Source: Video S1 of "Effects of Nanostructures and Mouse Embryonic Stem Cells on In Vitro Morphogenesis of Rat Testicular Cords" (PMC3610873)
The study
The authors culture a mix of Sertoli cells (epithelial) and peritubular cells (mesenchymal) from the testes of 7-day-old rats on flat or finely grooved silicone (PDMS), and ask how surface topography, cell density and mouse embryonic stem cells affect how the cells arrange themselves.

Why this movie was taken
To follow live what a long-term culture does. Cells were seeded at 10^6 cells/cm2 on PDMS with 350 nm wide gratings, in serum-free DMEM without medium change; the text describes no added stem cells or conditioned medium for this series. By two weeks the cultures were confluent monolayers with some Sertoli cell clusters. Filming began at day 14, when the first cell movements were seen. Single panel, transmitted light (the methods state phase contrast), no fluorescent marker. The frames have no labels, clock, scale bar or grating direction. 720 frames over 24 h, so about 2 min per frame (about half the frames in the file are distinct); 1 s of video is 10 min.

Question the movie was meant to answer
How does the arrangement of the cells and clusters change, if at all, over this day of culture?

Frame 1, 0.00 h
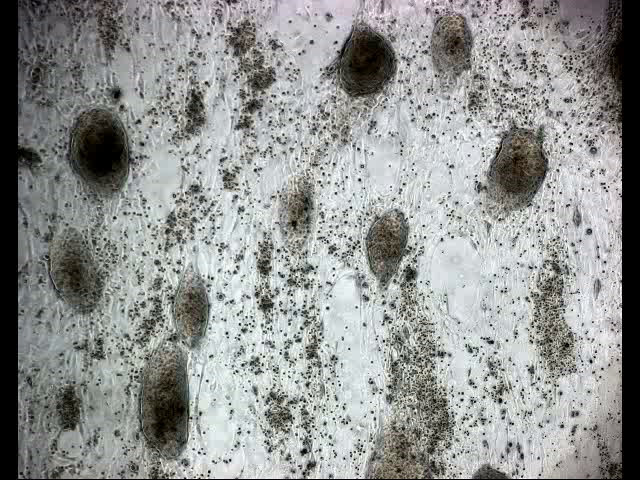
In the young rat testis, Sertoli cells form the epithelium of the seminiferous cords, while flattened, contractile peritubular cells wrap those cords, and the two together build the basement membrane between them. Dissociated and mixed, they are known to re-sort: Sertoli cells cohere through strong junctions, and peritubular cells spread, pull on matrix and enclose them. Here both have spent 14 days on 350 nm grooves without fresh medium, and the movie asks whether this arrangement holds or reorganises.

Sorting is already well advanced. Several cell masses have compacted into dense ovoids, thick enough to block much of the light, with smooth outlines and, in the close-up, concentric layers of flattened cells at the rim. These are probably Sertoli clusters ensheathed by peritubular cells, though nothing here labels either type. Looser granular patches and strips may be less compacted clusters. Between them lies a sheet of elongated cells sharing one orientation, which most ovoids also follow; contact guidance by the grooves is the likely cause, but the grating direction is not shown. Rounded clear areas look thin or empty of cells, perhaps where the sheet is opening under tension. The scattered dark specks could be dead cells, debris or lipid-laden cells. One frame cannot show movement.

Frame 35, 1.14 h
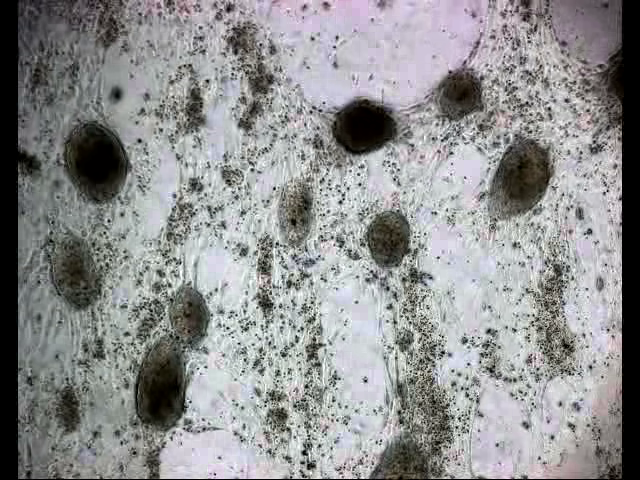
The confluent sheet is tearing open and retracting, carrying its clusters along. A cell-free gap opens at the upper border, and the darkest ovoid below it is pulled inward by about its own length. Nearly half of that comes between about 0.2 and 0.4 h; the rest follows at a steady rate of roughly 0.6 ovoid lengths per hour, with no sign of dying away by 1.14 h. The quick step fits elastic recoil of a prestressed layer whose attachment has failed, rather than crawling. The steady phase needs a maintained pull, probably active contraction, or an edge that keeps peeling. Its smaller neighbour follows later, from about 0.6 h, with its own quick step between about 0.7 and 0.8 h. The gap's smooth, concave margin, drawn between these clusters by stretched cells, suggests a contractile edge anchored on them; peritubular actomyosin is the probable source. Smooth muscle cell sheets are known to fail in a similar way, contraction opening a hole that widens by elastic recoil (PMC10008632).

Clusters also shorten along the common axis where their tethers slacken. The darkest ovoid now lies across that axis and blocks more light, so it has probably thickened. The lower-left ovoid shortens as another gap opens beneath it, and a third appears at lower right. This supports the tension idea, although weakened adhesion to the PDMS could be the trigger. Much of the aligned sheet still holds.

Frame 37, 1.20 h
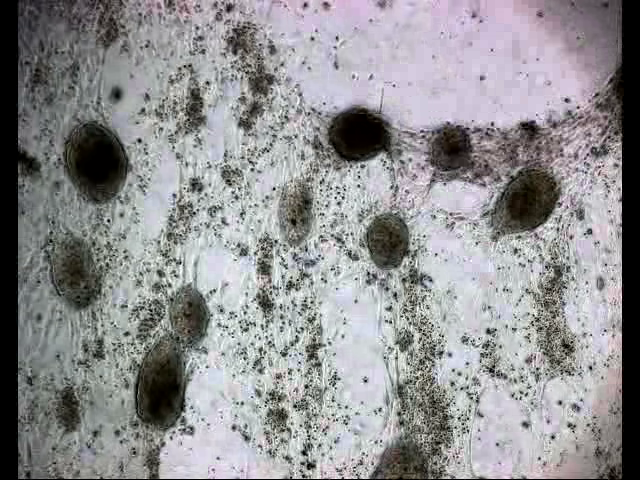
The strip of sheet separating the upper gap from a second one at the upper right has given way, and the freed tissue has snapped inward. Within a few minutes the two gaps merge, and the small cluster beside the darkest ovoid is carried inward by more than its own diameter. That is too abrupt for crawling, so it is probably another elastic recoil after a tether or its attachment to the PDMS failed. Retraction therefore comes as successive failures, not one smoothly slowing relaxation.

The recoiled cells crowd into a darker, denser band, still strung from the darkest ovoid through the small cluster to the mass at the right edge. The cleared PDMS keeps only scattered specks, so the sheet probably peeled off as a unit, perhaps with its matrix.

The displaced band flattens the opening beneath it and pushes and tilts the large right-hand ovoid, which now tapers to a point at its lower end, probably where it remains tethered. Clusters on the left hardly move, so the intact sheet there still holds.

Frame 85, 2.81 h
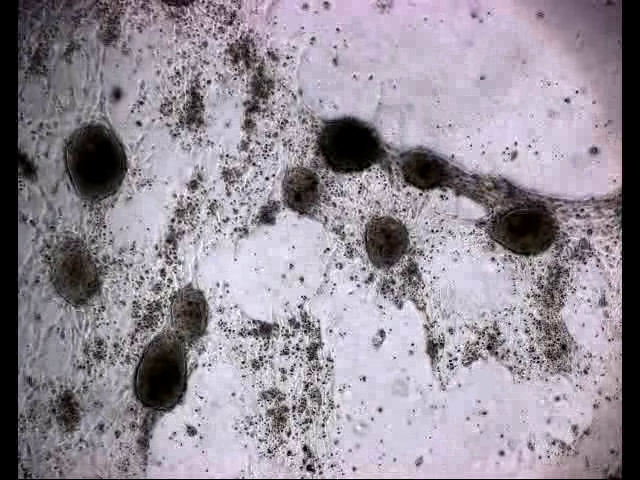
The sheet is now failing at its centre as well, while the retracted band above it condenses into a cord joining clusters. Between 2.0 and 2.3 h the aligned tissue below the small central ovoid parts, and cells bunch on both sides of the new gap, as expected if both halves were under tension. Its tether lost, that ovoid shortens, rounds up and darkens. The granular strip to its right also breaks, leaving a frayed stump, and the cluster at its lower end, already drifting away, leaves the field. The band loses its upper hold at the right edge in the same period.

Between ruptures, the band narrows and darkens steadily, drawing the small cluster toward the darkest ovoid and shrinking the opening beneath. Sustained actomyosin contraction probably adds to the recoil. The large right-hand ovoid pivots about its tapered tip, which supports a tether there. Left-hand clusters stay in place, except that the lower one shortens further.

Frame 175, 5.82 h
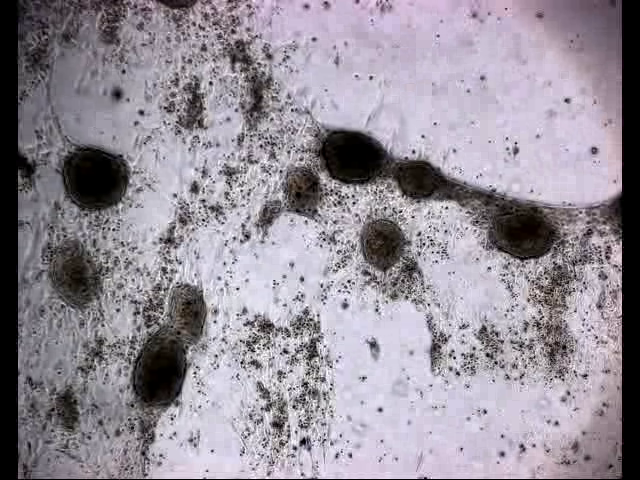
Rupture has now reached the left side, while elsewhere the tissue settles into slow contraction and spreading. At about 3.0 h the sheet above the large upper-left ovoid parts, leaving a smooth, curved margin still strung to it. That ovoid shifts at once by about a tenth of its length toward its remaining attachments, then creeps on, and by 4 h its length-to-width ratio has fallen from about 1.25 to 1.05. It rounds up as expected once its upper tether slackens.

The band pulls its opening shut by about 4.1 h and condenses into a taut cord. The darkest ovoid stretches along the cord's axis, and a dark mass, probably another cluster, is drawn in at the right edge. Hours of gradual tightening favour active actomyosin contraction over recoil alone.

Cells at the margins of the central gap and the island below unbunch and extend into the bare PDMS, blurring the edges. This slow advance looks like crawling, probably by peritubular cells, and implies that at least part of the exposed surface remains adhesive.

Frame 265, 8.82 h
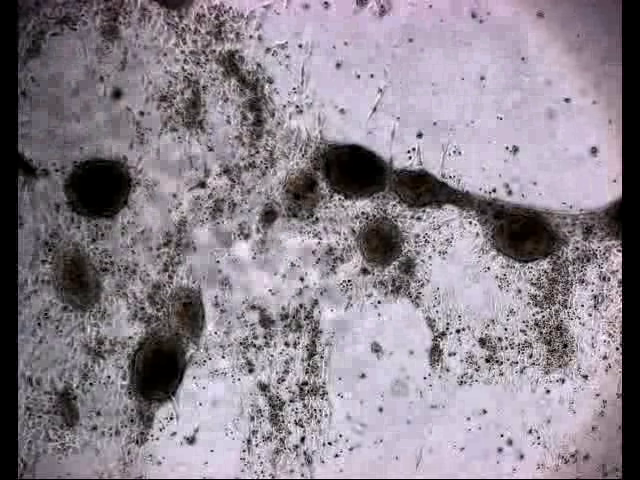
Most of the tissue stays in its slow phase, but one upper attachment gives way. Between about 8.2 and 8.3 h the tissue beside the upper-left ovoid tears free of its upper hold: the curved strand above the ovoid is lost, and the freed cells collapse into a taut strand that now links the ovoid to the mass at the left edge. Over the next half hour the ovoid shifts toward the lower tissue by about an eighth of its width. This is a small rupture that moves the load onto a side anchor. Slightly earlier, from about 8.0 h, the darkest ovoid, nearly still until then, shifts the same way by roughly a sixth of its width within half an hour, so tension changes on both sides in the same period. The small cord cluster flattens along the cord, as expected under sustained pull, and beside the central gap a frayed tail compacts into a separate small clump.

Single cells meanwhile leave the torn edges. Above the cord and along the upper gap's left margin, spindle-shaped cells extend onto the bare PDMS, probably peritubular cells. Several lie along the sheet's original axis with few neighbours to align them, which strengthens the case for guidance by the grooves, though residual matrix tracks could do the same.

The mottled haze drifting over the centre is probably out-of-focus material or compression, so gap closure there cannot be judged.

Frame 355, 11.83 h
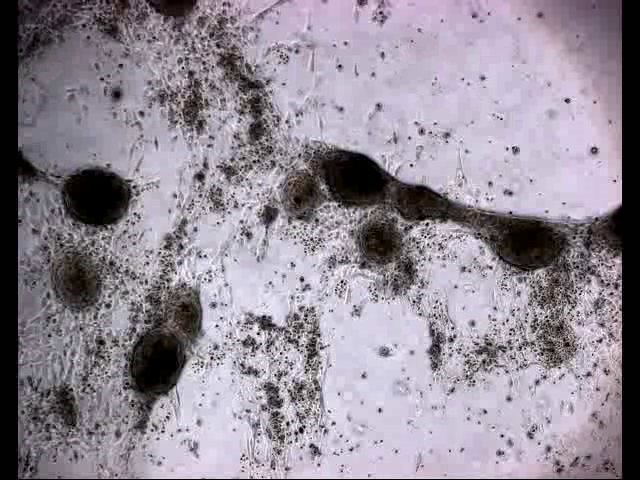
The system is in its slow, contractile phase, with no new large rupture. The cord tightens into a more continuous structure: the notch between the darkest ovoid and the small cord cluster disappears within about an hour, and the ovoid tapers toward its neighbour. Cells at the cord's margin, probably peritubular, may be drawing a shared sheath over both. The cord also creeps away from the upper gap while the large right-hand ovoid flattens against it, its length-to-width ratio rising from about 1.3 to nearly 1.5, consistent with sustained tension.

The upper-left ovoid shifts a little further toward the lower tissue, while its strand to the mass at the left edge stays taut, so that side still anchors it. A cluster at the upper border moves further into view.

With the haze gone, the central gap is seen to be still open, with scattered cells inside. Individual spindle cells above the cord appear and withdraw, mostly keeping the original axis. They explore the bare PDMS but have not rebuilt a sheet, perhaps because adhesion or proliferation is limited in this unfed, serum-free medium.

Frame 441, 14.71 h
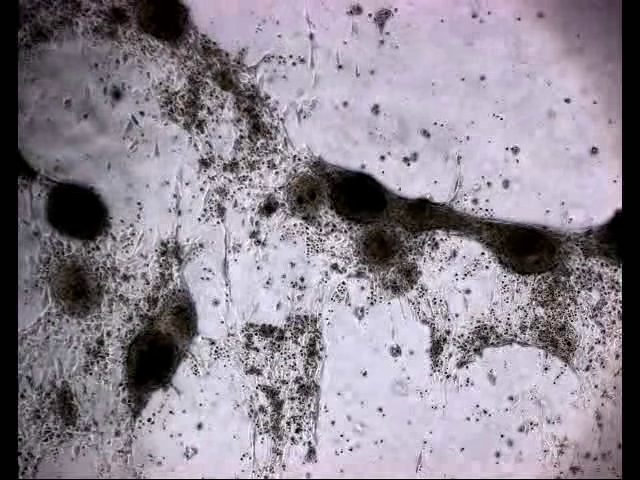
The remaining tissue is rearranging into contractile arcs strung between clusters, and the upper-left ovoid has lost its anchors on the central side. The strands there fade between about 12 and 13.4 h, and the ovoid swings sideways toward the left edge, fastest between about 13.1 and 13.6 h, then creeps. It goes on moving toward the paler cluster below it, so it is probably held between that lower tissue and the strand to the left-edge mass. In the same period it lengthens again, from a length-to-width ratio of about 1.17 to 1.27, and its long axis turns into line with that strand, as expected if tension shapes it.

The cord is pulled on faster than before: the darkest ovoid drifts away from the upper gap by about 0.3 of its length, roughly twice as far as in the preceding three hours. Below the large right-hand ovoid, the ragged margin gathers from about 13.7 h and by 14.7 h has become a smooth concave arc between two tissue corners. The left margin of the upper gap also clears and straightens beneath the upper-border cluster after 14.2 h. All fit tension along free edges, probably from peritubular actomyosin.

The small cord cluster loses its bulge as the cord evens out, and the lower-left pair comes to share one spindle-shaped outline, consistent with a common sheath; whether their cores fuse cannot be seen. Thin strands now run along the original axis across the central gap, so spreading continues, but they have not closed it.

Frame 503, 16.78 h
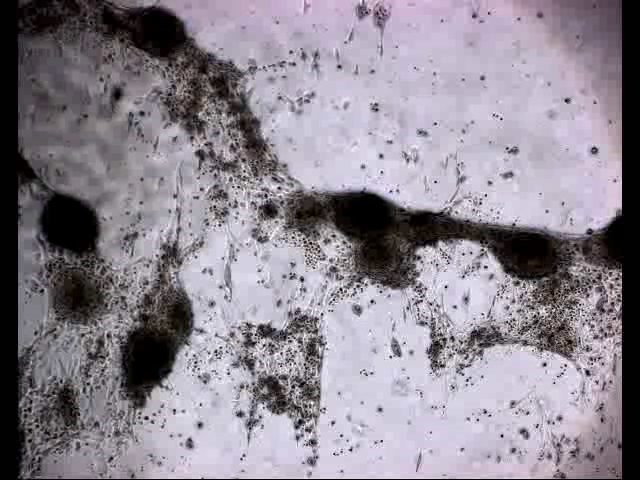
The clusters around the darkest ovoid are being gathered into one contractile unit. The granular cluster on its left flattens and darkens into the end of the cord, while the cluster beneath comes into contact with it and merges in outline with the small clump below. The shared smooth outline suggests one sheath, probably peritubular; the cores may remain separate.

The corner that tied the cord to the tissue strip above withdraws, mostly between 15.7 and 16.1 h, and the ovoid shifts toward the central gap, then only creeps. The strip narrows and its free edge becomes a concave arc continuous with the cord, as expected of edge tension. Its upper-border cluster is now drawn fully into view.

In the same period the central island loses its lower attachment and pulls up into a denser clump, with one strand left along the original axis. The lower-left ovoid's tail then shortens. Adhesion is thus still failing locally, so the quieter phase was not a final settling.

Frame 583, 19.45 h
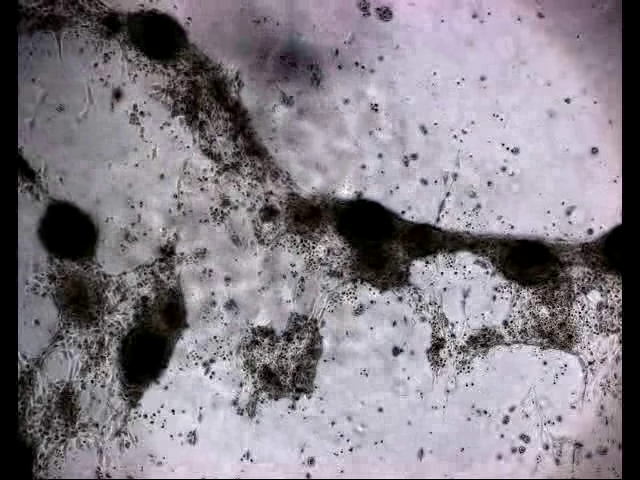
The tissue is still coming off the PDMS piece by piece, and each freed remnant compacts. The central island loses its long lower tail between about 17.4 and 17.6 h and draws up into a compact clump. A thinner tether on its other side looks unchanged until about 19.4 h, then is lost within minutes, and its root springs back toward the island. That suggests abrupt adhesion failure first, with contraction following.

Near the lower-left clusters, the strand along the original axis is lost between about 17.7 and 18.1 h, and a smooth concave arc spans the two clusters instead. Edge tension therefore shapes this remnant too. The upper strip narrows and its free edge darkens, while the darkest ovoid stands out more from the cord, perhaps rounding as the sheath tightens.

Several spindle cells on bare PDMS lose their processes and round up. One group above the cord instead straightens into a single strand, nearly along the original axis. Single-cell spreading is thus also faltering, probably from weak adhesion or declining health in unfed medium.

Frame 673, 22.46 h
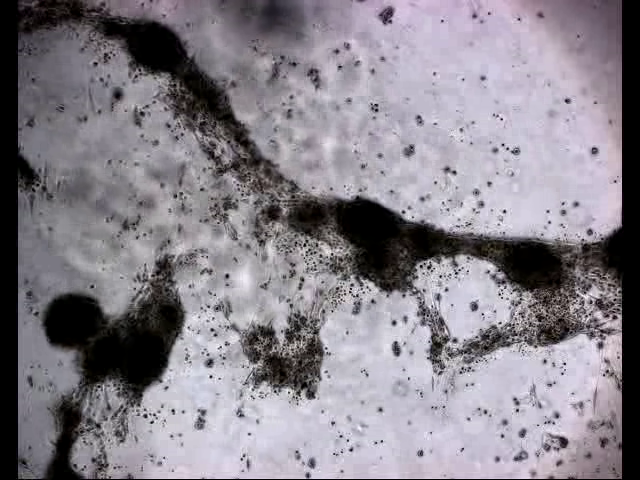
The left-hand tissue has lost its side anchors and collapsed onto its own clusters within about ten minutes. Until about 21.4 h the upper-left ovoid creeps toward the paler cluster below it by only about a quarter of its length, held by a strand to the left-edge mass that thins to a thread. Near 21.8 h the paler cluster's own small tether at the left edge lets go. The thread is still there at 21.86 h and gone at 21.93 h, when the ovoid rounds up and jumps toward the paler cluster; its whole jump is more than half its length. By 22.0 h the sheet at the left edge has come away too. The paler cluster, now much darker and so probably thicker, is pressed against the lower-left pair, and the granular tissue below is swept into a cord. One failure appears to overload the next, as expected in tissue hanging on few anchors. Clusters thus meet passively, carried by the contracting, probably peritubular, layer.

Beneath the large right-hand ovoid, the arc loses its outer corner after about 22.0 h and its edge draws up. The upper strip instead narrows and darkens steadily into a cord, which suggests active contraction. The darkest ovoid blends back into the cord, weakening my earlier suggestion that it was rounding, and the lone spindle strand above disappears.

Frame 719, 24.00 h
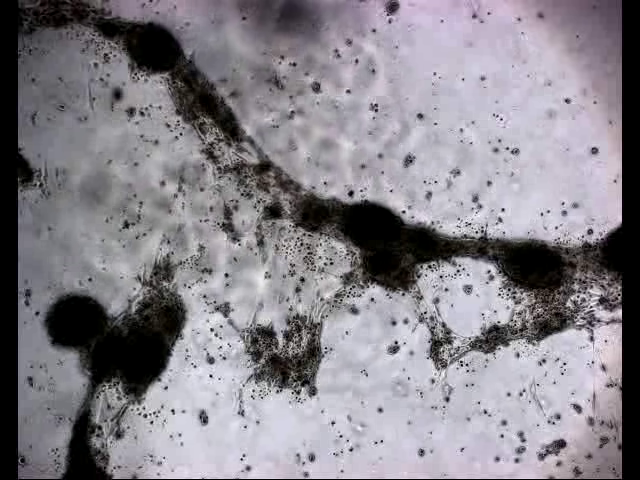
The remnants keep contracting into cords and rounded clusters, with no rupture on the scale of the earlier ones. The upper strip narrows and its upper-border cluster rounds up. From about 23.2 h the strip also thins midway, and by 23.5 h a few parallel strands bridge two denser segments. The tissue is probably gathering toward the clusters at either end and stretching the stretch between them, a likely next site of failure, though it holds to the end.

The darkest ovoid creeps slightly toward the large right-hand ovoid, and beneath its granular neighbour the tissue edge clears into a smooth arc. The cord below the lower-left clusters becomes darker and smoother, while the rounded ovoid beside them hardly moves, as expected once its tether is gone.

Over the day, an aligned sheet has become clusters strung on contractile cords. Local adhesion loss under probable peritubular tension best explains this, but neither force nor cell type was measured, and contraction has not finished.

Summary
Testicular cells, probably Sertoli clusters linked and wrapped by contractile peritubular cells, behave as a prestressed sheet that holds only while it adheres to the PDMS. At 0 h, ovoid clusters sit in an aligned, nearly continuous layer. By 1.2 h the sheet has torn at its upper side and snapped inward, with steady retraction between the quick steps; between 2.0 and 2.3 h it parts centrally, and at about 3.0 h rupture reaches the left. Slower shortening follows for hours, probably driven by actomyosin: the recoiled band pulls its opening shut by about 4.1 h and becomes a cord joining clusters. Spindle cells meanwhile spread onto bare PDMS without rebuilding the sheet. The quiet phase is broken at about 8.2 h, when the upper-left tissue loses its upper hold. From about 13 h tethers fail more often, free edges form smooth arcs, and by 16.8 h the clusters around the darkest ovoid share one outline. Between about 21.8 and 22.0 h the left-hand tissue loses its side anchors one after another and collapses onto its clusters. At 24 h, rounded clusters and cords remain, still contracting.

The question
The arrangement changes profoundly: an aligned monolayer with separate clusters becomes a sparse network of clusters strung on cords, with much bare PDMS between. Clusters move mainly as passengers of the retracting tissue, round up when tethers fail, and gather into groups. The movie answers what happens clearly: compare 0.00 with 2.81 h for rupture, 11.83 with 16.78 h for condensation, and 24.00 h for the outcome. It answers why only partly. Contractile smooth muscle cell sheets are known to tear, recoil and round into clusters in much the same order, and a contractility inhibitor slows this (PMC10008632), so the tension reading is plausible. But here cell types are unlabelled, force and adhesion are unmeasured, and without a flat or fed control the roles of grooves, medium exhaustion and disturbance at the start of filming cannot be separated. No stable endpoint is reached.

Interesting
First, cluster shape follows the tethers, most clearly in the upper-left ovoid. Its length-to-width ratio is about 1.25 along the sheet axis before release, 1.05 by 4 h after the sheet above it parts, and 1.3 by 15 h along the oblique strand that then holds it; it rounds again when that strand snaps near 21.9 h. Tension in surrounding tissue may therefore hold cluster shape, rather than the grooves directly. I am confident of the association, fairly confident of the cause; laser-cutting single tethers would test it. Blebbistatin before rupture would help only at moderate dose, since high doses detached whole sheets of smooth muscle cells (PMC10008632).

Second, neighbouring clusters come to share one outline by 16.78 h. This could be a common peritubular sheath, an early step toward cord-like tissue, or simple crowding. Sertoli and peritubular cells cultured together on plastic are reported to form nodules of Sertoli cells surrounded by peritubular cells, with basement membrane between them (reviewed in PMC5708723). Confidence is low here; live imaging with SOX9 and smooth muscle actin reporters, then laminin staining, would show whether cores fuse and a basement membrane forms.

Third, isolated spindle cells on cleared PDMS mostly keep the original axis, yet many later round up or disappear. Grooves or residual matrix may guide them while adhesion or health fails. Confidence is moderate for guidance, low for the cause of failure; compare flat PDMS, matrix removal, fresh medium and viability dyes.

